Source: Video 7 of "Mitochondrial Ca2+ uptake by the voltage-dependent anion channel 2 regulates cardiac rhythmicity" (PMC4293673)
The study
The authors use zebrafish tremblor mutants, which lack the heart sodium-calcium exchanger NCX1h and so have a calcium extrusion defect; earlier work described their heart contractions as unsynchronised, resembling fibrillation. They screened chemicals on these embryos and study one synthetic compound, efsevin.

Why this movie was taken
It is one of three calcium movies (wild type, tremblor, efsevin-treated tremblor). This one is a live tremblor embryo treated with efsevin, given as 1 day old (methods: 36 hours post fertilisation). The heart muscle expresses the calcium sensor gCaMP4.1 (myl7 promoter), brighter when calcium rises. Contraction was blocked with a tnnt2 morpholino so that the heart stays still. Each pixel's fluorescence was normalised and shown as a heat map in a single panel; the colour key is not given, but white through green to red presumably means rising signal. Black is outside the heart. Chambers are not labelled. Recorded at 30 ms per frame; the file seems to contain repeated frames, so playback timing is unsure. No clock or scale bar.

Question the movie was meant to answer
What is the pattern of calcium signals over space and time in a tremblor heart treated with efsevin?

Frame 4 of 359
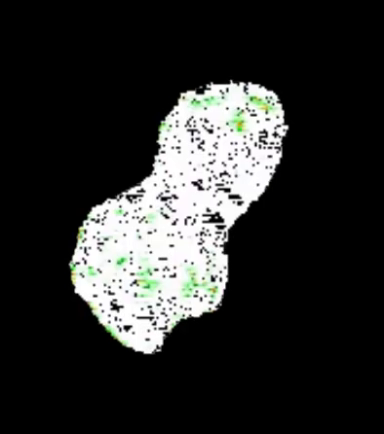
This is the heart of a day-old zebrafish embryo, a muscle-walled tube with two swellings joined by a narrower waist, presumably atrium and ventricle meeting at the atrioventricular canal, though which is which cannot yet be told. In a normal embryonic heart, pacemaker cells at the inflow end start each beat. Excitation then spreads from cell to cell through gap junctions, opening L-type calcium channels, and the sarcoplasmic reticulum can add further calcium. Between beats, SERCA pumps calcium back into the reticulum and NCX1 expels it across the membrane. Tremblor cardiomyocytes lack that exchanger, so they should struggle to clear calcium. The movie tests whether, with efsevin, their calcium rises as ordered waves or as scattered, unsynchronised local events. The tnnt2 morpholino stops contraction but should leave the calcium signals running.

At this moment most of the myocardium is at low calcium, as expected between beats: gCaMP signal is near baseline through the waist and most of both chambers. Small raised patches remain in both chambers, with no continuous front joining them. They could be local calcium release, the tail of an earlier transient, or noise amplified by per-pixel normalisation; one frame cannot separate these.

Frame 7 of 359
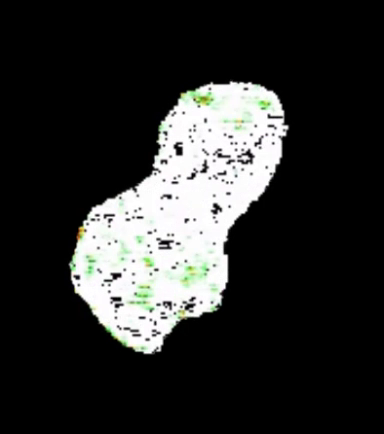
The heart is still resting between beats: no wave has started, and the waist and the adjoining part of the narrower chamber stay near baseline. The interval holds only one new image because the file repeats frames, so it probably spans about 30 ms, too little to judge rhythm.

The raised gCaMP patches persist in the same regions, the outer end of the narrower chamber and the body and rim of the broader one, but their fine pattern reshuffles without any patch spreading into its neighbours. Activation passed through gap junctions should advance as a front, so this is not conducted excitation. Their recurrence in the same regions could mean cardiomyocytes there are clearing leftover calcium slowly, or simply that dim regions give noisier normalised values.

Fewer pixels inside the heart are black, but this probably says nothing about calcium: a resting wild-type heart recorded the same way loses black pixels just as fast over its first images, so the change probably comes from how the recording was processed.

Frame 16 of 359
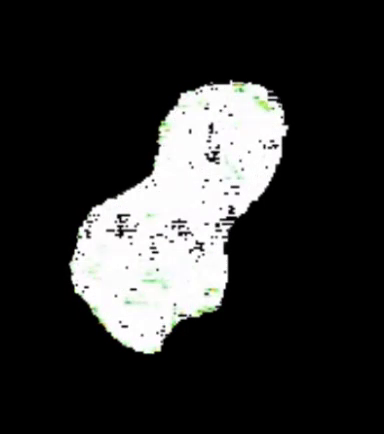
The heart is still between beats, and its cardiomyocytes stay near resting calcium with only scattered flicker. Across three new images, about 90 ms if each is one recorded frame, the raised gCaMP patches in the broader chamber become sparser, but they come and go rather than fade steadily, and never cover more than about 2% of that wall. The patches at the outer end of the narrower chamber shift too, and one near its rim brightens briefly before weakening. Changes this small and uneven cannot separate the tail of an earlier transient from noise or small local release. If leftover calcium is being cleared, then without NCX1h it would have to go through SERCA, plasma-membrane calcium pumps and probably mitochondria; the movie cannot separate these.

One small spot in the broader chamber near the waist appears and fades without recruiting its neighbours. It could be a local calcium release or noise, but it starts no wave.

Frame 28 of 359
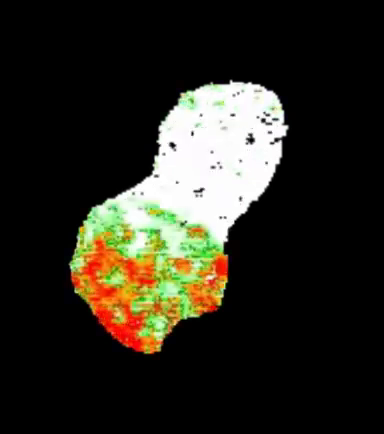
The broader chamber fires a calcium transient that spreads like a conducted wave. Over four new images, about 120 ms if each is one recorded frame, gCaMP rises first at the end farthest from the waist, along the nearby rim and in a weaker mid-wall patch. These regions grow and join, then most of the chamber wall lights up within a single new image, with the leading edge now at the waist. Cardiomyocytes are probably passing depolarisation through gap junctions, each opening L-type channels. The scattered onset could mean several early sites, or one source sampled too coarsely.

Starting at the outer end suggests this is the atrium, driven from its inflow pole, although an ectopic start in the ventricle isn't excluded. The narrower chamber, probably the ventricle, stays at baseline apart from its flickering outer patches, so excitation has not visibly crossed the canal.

Low islands within the active wall may be lagging cells or uneven sensor signal, but neighbouring regions are clearly recruited together, unlike isolated local release.

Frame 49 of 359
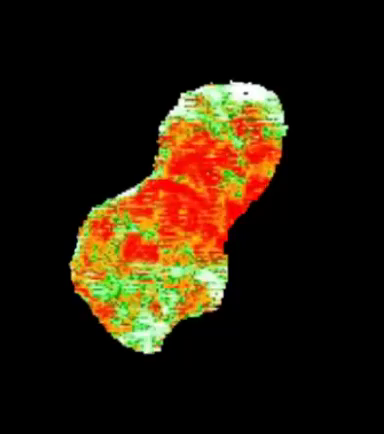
The transient crosses the waist and recruits the second chamber, so this heart is conducting one coordinated beat. Over seven new images, about 210 ms at one recorded frame each, gCaMP signal fills the broader chamber, moves through the waist and climbs the narrower chamber, whose outer end rises last and is still partly at baseline. This order strengthens the atrium-to-ventricle reading, though a reversed beat is not excluded.

The front takes about three images to pass the waist without stopping, then covers much of the presumed ventricle in two or three. That could reflect slower conduction in the canal; other work puts the appearance of the atrioventricular delay at or soon after this age (PMC8558220, PMC4161048). Both flanks of the ventricle at first lead its middle, one of them clearly, so the front is uneven but continuous.

The presumed atrium is already recovering, its outer end first, roughly following activation order. Cells lacking NCX1h are therefore lowering calcium; other work links efsevin to mitochondrial uptake through VDAC2 (PMC7279994), but the movie cannot identify the route.

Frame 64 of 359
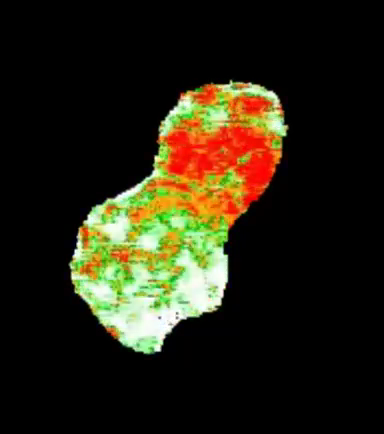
The beat is now in its relaxation phase, and recovery follows the path of excitation. Over five new images, about 150 ms at one recorded frame each, gCaMP signal in the presumed atrium falls to near baseline at the outer end first, then toward the waist. The canal stays high until the atrium is mostly low, and only then drops to intermediate levels. Cardiomyocytes without NCX1h thus clear most of this transient within one beat, though much more slowly than it rose.

The presumed ventricle stays high through most of its body, as expected from later activation and perhaps a longer action potential. Its outer end fills late and patchily, either because conduction there is slow or because the sensor signal is weak.

Residual atrial patches shift and shrink without recruiting neighbours, so they look like unevenly recovering cells rather than new activity. No new wave re-enters the recovering atrium from the still-active ventricle, unlike what fibrillation-like activity would predict.

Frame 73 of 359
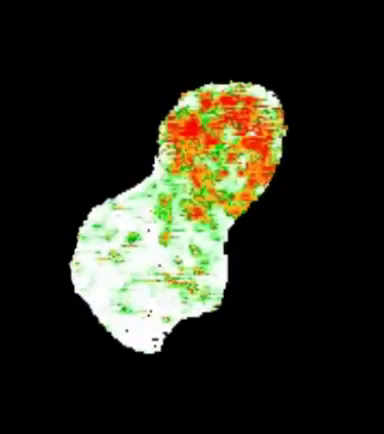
The heart is completing its first full calcium cycle, with the presumed atrium back near rest and the ventricle now starting to relax. Over three new images, about 90 ms at one recorded frame each, atrial gCaMP signal falls to baseline apart from small, shifting spots that recruit nothing. The canal follows, clearing from its atrial side, so recovery still sweeps along the conduction path.

In the ventricle, the solid high signal breaks up near the canal and through the middle, while the outer end keeps its patchy signal with little net change. Its distal cardiomyocytes are therefore still near their peak as proximal ones decline, which favours late activation there over weak sensor signal alone. Across the chamber's width the match is looser: the flanks rose first, yet the middle begins to break up early, perhaps because its transient was smaller or shorter.

NCX1h-deficient ventricular cells are thus also starting to lower calcium, by a route the movie cannot identify. No new atrial wave has begun, so the beat interval remains unknown.

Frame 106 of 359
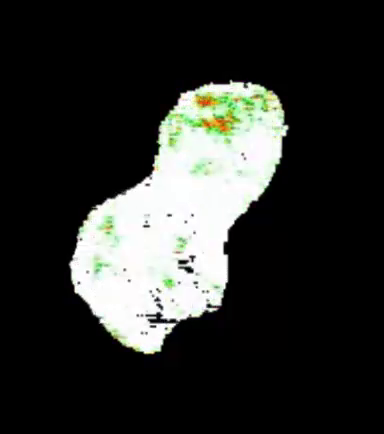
The ventricle now relaxes and the heart returns almost to diastole after one complete beat. Over about 330 ms, at one recorded frame per new image, ventricular gCaMP signal thins patchily, then clears from the canal end outward. The last raised patches sit near the outer end, so recovery broadly follows activation. Ventricular cardiomyocytes without NCX1h can therefore clear most of a transient between beats, but gradually, far more slowly than it rose.

One of the remaining distal patches brightens in the newest image but recruits no neighbours, so it may be flicker rather than a new event.

The atrium stays quiet apart from transient spots, and black pixels multiply there as its signal bottoms out while the still-raised ventricle has almost none. That supports reading black as the scale's floor.

No new wave has begun roughly 800 ms after the atrium lit up, if timing holds, so the beat interval exceeds that.

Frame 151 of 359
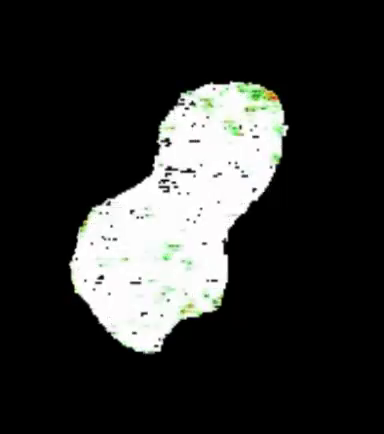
The heart reaches full diastole and stays there: the ventricle finishes clearing calcium and no new beat begins. gCaMP patches at its outer end persist briefly, then break up and fall close to baseline, completing the recovery from canal to outer end. Ventricular cardiomyocytes without NCX1h thus get close to resting levels between beats. Black pixels appear in the outer ventricle as it empties, further supporting black as the scale's floor.

Weak spots still come and go in the atrium, and small ones have reappeared at the ventricle's outer rim. None recruits its neighbours. This flicker outlasts the transient's tail and covers about as little of the atrial wall as the resting patches before the first beat, so those were probably noise or small local release rather than leftover calcium.

The pause since the atrium lit up is now about 1.2 s, if timing holds, with no re-excitation from either chamber.

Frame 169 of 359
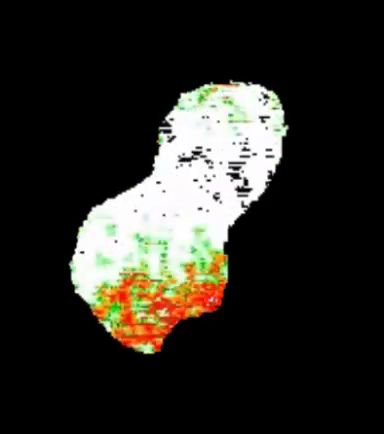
The heart starts a second beat from the same place as the first. Over the last two or three new images, about 60 to 90 ms, gCaMP signal rises along the outer rim of the presumed atrium, strengthens at the outer end, a side flank and a nearby mid-wall patch, then merges into a broad, ragged front. The waistward part of the atrium has only weak signal and the opposite flank lags, so conduction is caught partway.

This repeat of the earlier onset favours a stable pacemaker region at the inflow pole over a chance ectopic start, and strengthens the atrial identity.

Matching phases of the two beats gives an interval of roughly 1.4 s, about 40 per minute if timing holds; one interval cannot establish regularity.

The ventricle and canal remain at rest. A ventricular rim spot brightens before the beat and fades without recruiting neighbours, so local flicker is not triggering waves.

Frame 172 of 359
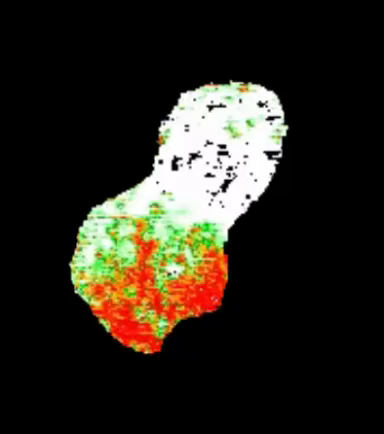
The second beat's wave sweeps through most of the presumed atrium and reaches the edge of the canal. In the single new image, about 30 ms if timing holds, gCaMP signal in the outer end climbs from mixed to mostly high. The waistward half, nearly at rest before, rises to intermediate levels, and a high strip runs ahead through the mid-wall. The flank that lagged is now joining. Recruitment this quick and broad fits depolarisation passed through gap junctions and opening L-type channels, rather than calcium diffusing between cells.

The graded levels behind the front probably reflect cells at different points in their upstroke, blurred by the sensor's own rise time. A small island stays low, even at the scale's floor, while its neighbours rise; it could be late cells or poor sensor signal, but the wave passes around it.

The ventricle remains at rest, its outer spots shifting without spreading, so the atrium again leads.

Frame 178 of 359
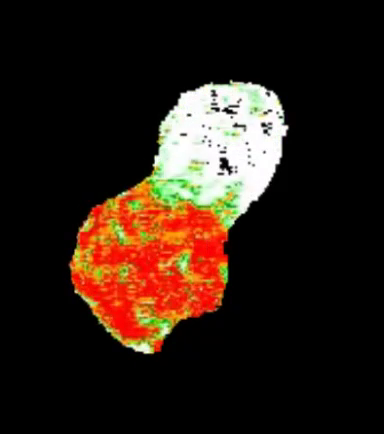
The atrium completes its second upstroke and hands the wave to the atrioventricular canal, while the ventricle waits at rest. Over two new images, about 60 ms if timing holds, gCaMP signal climbs to high levels across nearly the whole atrial wall. The lagging flank and waistward half catch up, so the earlier graded levels were mostly cells partway through their upstroke. The low island also rises off the scale's floor but stays below its neighbours, which favours late or weakly reporting cells over inactive ones.

The leading edge now advances only a short way into the canal, where signal is low to intermediate and slightly stronger along the flanks. This fits the slower passage seen in the first beat, probably because canal cells couple weakly and have slow, calcium-dependent upstrokes, as known from other work.

A sliver at the atrium's outer tip has dropped. This may be early recovery where activation began, but one image can't exclude edge flicker.

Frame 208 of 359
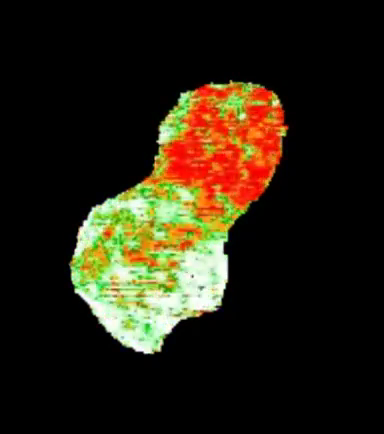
The heart completes a second atrium-to-ventricle beat, repeating the first beat's route. Over about 300 ms, if timing holds, the wave takes roughly 80 ms to work through the canal, then recruits most of the ventricle in about 60 ms. One ventricular flank again leads, this time by one or two images over the middle, while the opposite flank lags and the outer end fills last and patchily. The repeated overall order suggests a stable conduction pattern, probably slow canal cells feeding better-coupled ventricular cells that open L-type channels in turn.

The atrium begins recovering at its outer rim while the ventricle is still filling, so the early drop at its tip was probably real recovery. One waistward flank then clears while a mid-chamber band stays raised, so local differences in transient size or clearance modify the outer-end-first order. The canal now declines from its atrial side.

NCX1h-deficient cells are again lowering calcium, and no wave returns from the active ventricle into the recovering atrium, which supports coordinated beating rather than fibrillation-like activity.

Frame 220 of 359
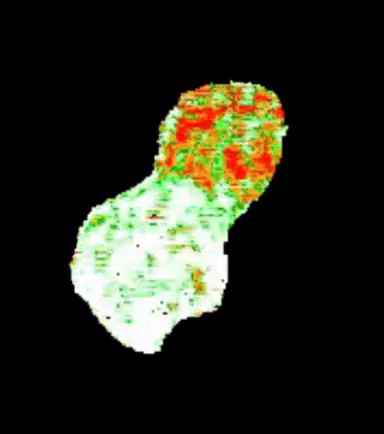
The heart moves into relaxation after its second beat, with the atrium returning almost to rest as the ventricle starts to lower its calcium. Over four new images, about 120 ms if timing holds, the raised mid-atrial band breaks up and its last strong patches fade near the canal. Recovery there is patchy rather than a clean sweep, since part of the canal side clears before those patches do. The canal itself then falls to low levels.

In the ventricle, gCaMP signal drops near the canal and in a narrow streak through the middle, while bands on either side stay high; the flank that activated first holds its signal best in the outer half, and the late-activating flank never reached as high. Ventricular cells are therefore not recovering simply in the order they fired. The first beat also broke up early in the middle, but the difference across the chamber is small, so a stable regional difference in transient size or clearance is only possible.

NCX1h-deficient cells thus again clear most of an atrial transient within one beat, so no stepwise calcium build-up is evident. One small atrial patch brightens and lasts two images without recruiting neighbours, and could be local release or noise.

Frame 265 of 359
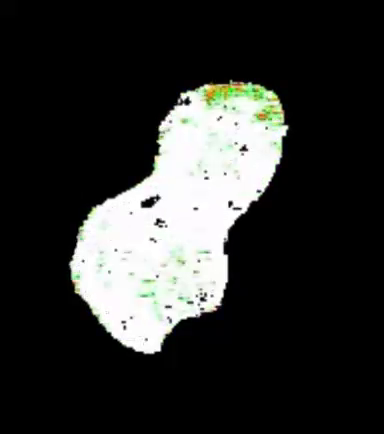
The ventricle completes its second relaxation, and the whole heart returns almost to diastole. Over about 450 ms, if timing holds, ventricular gCaMP signal falls first near the canal, then through the body, leaving raised patches along the outer rim. Most of this drop takes about 150 ms; the distal tail then fades slowly and unevenly. The ventricular body clears in the same order and at a similar pace as in the first beat, so NCX1h-deficient cells there recover reproducibly. The outer end is different: it filled more fully this time and still holds about two to three times the signal it had at this phase of the first beat. Those cells may clear a larger transient more slowly, although weak sensor signal there could exaggerate the difference.

The atrium and canal settle to baseline, with scattered pixels at the scale's floor. The atrial patch noted last time disappears, and other spots come and go without recruiting neighbours, which fits noise or small local release too weak to trigger a wave. About 0.9 s after the second atrial upstroke, no third beat has started, consistent with the roughly 1.4 s interval.

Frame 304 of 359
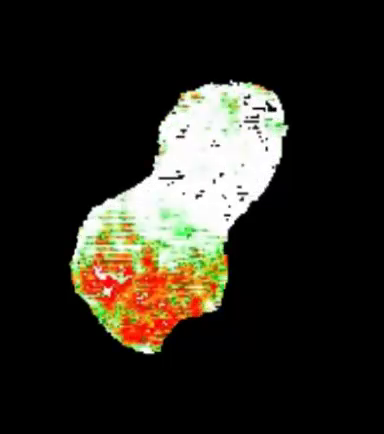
The heart fires a third beat after a full rest, and again the presumed atrium leads. The ventricle first clears its distal tail, leaving rim flicker, and floor-level pixels gather near the canal just before the beat, so NCX1h-deficient cells show no build-up of diastolic calcium.

Over about 70 ms, if timing holds, atrial gCaMP signal grows from weak patches on the outer rim to a raised strip along the outer end and one flank, the same flank that led the second beat, and then to high levels across the outer half and mid-wall. It grades to low at the canal, while the ventricle stays at rest. That order fits gap-junction conduction from a pacemaker region at the inflow pole. A mid-wall spot strengthens just beforehand, close to the patch that rose early in both earlier beats, so it may belong to the onset rather than being flicker.

Matching phases gives an interval near 1.3 s, close to the earlier 1.4 s, so a stable pacemaker is now better supported, though two intervals are few.

White islands directly abut the strongest signal, without the intermediate fringe seen around low islands, so these are probably off-scale highs where calcium has just surged, rather than late cells.

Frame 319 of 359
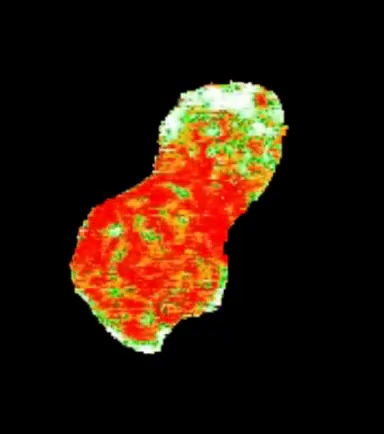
The third beat crosses from atrium to ventricle, repeating the one-to-one sequence of the first two beats. Over five new images, about 150 ms if timing holds, atrial gCaMP signal fills most of the wall. The front then takes about 90 ms to work through the canal before spreading through much of the ventricle in 30 to 60 ms. This again suggests slowly conducting canal cells feeding better-coupled ventricular cells, where depolarisation probably opens L-type channels almost together.

Ventricular recruitment is patchy: low islands persist, then shrink as neighbours activate, while the outer end lags. Mid-chamber cells now rise together with the flank that led the earlier beats, and the opposite flank lags as it did in the second beat, so the late flank repeats better than the lead of any one region.

The atrium's outer rim is already dropping while the ventricle fills, so NCX1h-deficient cells there again start recovering early. The white islands that abutted the strongest atrial signal settle into high signal within an image or two, as a brief overshoot of the scale would; separate, fringed islands nearer the canal fill later and are probably late cells.

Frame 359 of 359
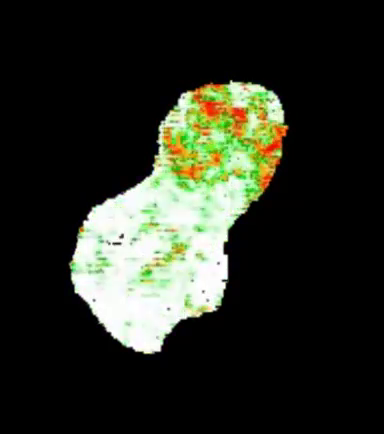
The third beat runs through to relaxation, so the heart ends the movie having conducted all three beats in the same order. Over roughly 400 ms, if timing holds, the ventricle's outer end fills while atrial gCaMP signal breaks up, clearing mostly from the outer end toward the canal. Mid-atrial patches fade last, as in the second beat, suggesting regionally slower clearance. The canal follows, then the ventricle begins clearing from its canal side, with patches persisting along both flanks and in the outer body.

NCX1h-deficient atrial cells return almost to rest, some to the scale's floor, so leftover calcium is not visibly accumulating. The low islands that widen in the atrium now are edged by intermediate signal, as expected of recovering cells, unlike the fringeless islands at this beat's upstroke.

No wave re-enters the atrium, and ventricular recovery is unfinished when recording stops. Three coordinated beats, 1.3 to 1.4 s apart, fit efsevin restoring synchrony, perhaps through mitochondrial uptake, but attributing this to efsevin needs comparison with untreated tremblor hearts.

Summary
Pacemaker cells at the inflow end probably start each beat. Depolarisation then passes through gap junctions and opens L-type calcium channels, so gCaMP reports a travelling rise in calcium; in other work, blocking these channels at 36 hours suppresses both voltage and calcium signals (PMC4161048). At about 10 ms per file frame, estimated from the repeated frames, the movie spans roughly 3.6 s. The presumed atrium fires from rest at about 0.3, 1.7 and 3.0 s, each time from its outer end and rim, with a mid-wall patch rising early. Each wave takes roughly 80 ms to pass through the atrioventricular canal, then recruits most of the ventricular body in about 40 to 80 ms, with the outer end last. The atrium begins recovering while the ventricle is still filling, and the ventricle mostly clears from the canal outward. Cardiomyocytes lacking NCX1h thus approach baseline between beats by a route the movie cannot identify; SERCA, plasma-membrane pumps and mitochondria are candidates. The third ventricular recovery is unfinished when recording stops.

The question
In this efsevin-treated tremblor heart, calcium rises as coordinated waves from presumed atrium to ventricle, one-to-one over three beats 1.3 to 1.4 s apart. Both chambers rest between beats, and no wave re-enters the recovering atrium. Frames 28, 169 and 304 show atrial activation, 49, 208 and 319 conduction into the ventricle, and 73 to 151 and 220 to 265 recovery. The companion movies support the comparison: the wild-type heart shows the same one-to-one order, while the untreated tremblor heart shows only scattered flicker, with raised signal never covering more than about 2% of it and no wave. The pattern is therefore wild-type-like in space but slower in recovery. This is consistent with rescue by efsevin, but it is one heart per condition, and per-pixel normalisation hides absolute calcium. The movie does not show the mechanism; other work finds that efsevin binds VDAC2 and enhances mitochondrial calcium uptake (PMC7279994). Absolute timing and chamber identity also remain less certain.

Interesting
1. Slow pacing. The heart beats about 43 times per minute, against about 59 in the wild-type companion if both were recorded at 30 ms per image. The authors' caption for 2-day-old treated hearts gives about 40% of the wild-type rate. Loss of NCX1h, efsevin or temperature could explain it. Low to moderate confidence, from one heart each. Compare rates across wild type, tremblor and efsevin doses at a controlled temperature.

2. Slow recovery. Transients last about 0.3 s at half height in the atrium and 0.4 s in the ventricle, against about 0.2 s in both wild-type chambers, and the ventricle's outer end keeps a longer tail after the second beat. Cells without NCX1h may clear calcium more slowly even when efsevin restores rhythm, though a slower rate or longer action potentials could contribute. Moderate confidence for the difference, low for its cause. Raw-signal decay times with simultaneous voltage, and blocking SERCA or mitochondrial uptake separately, would test it.

3. Slow canal. The front slows in the canal in all three beats, and by a similar 80 ms in the wild-type heart, so this delay is probably normal rather than an effect of the mutation or drug. Other work sees a delay from about 36 hours and low-conductance connexins enriched in canal cells by 48 hours (PMC8558220). Moderate confidence for the delay, low for its cause. Faster voltage mapping and connexin staining would test it.

4. Silent spots. Small diastolic spots recruit no neighbours. They could be local release too weak to trigger waves, or noise amplified by normalisation. Low confidence for release. Line scans of raw signal and blocking ryanodine receptors would help.

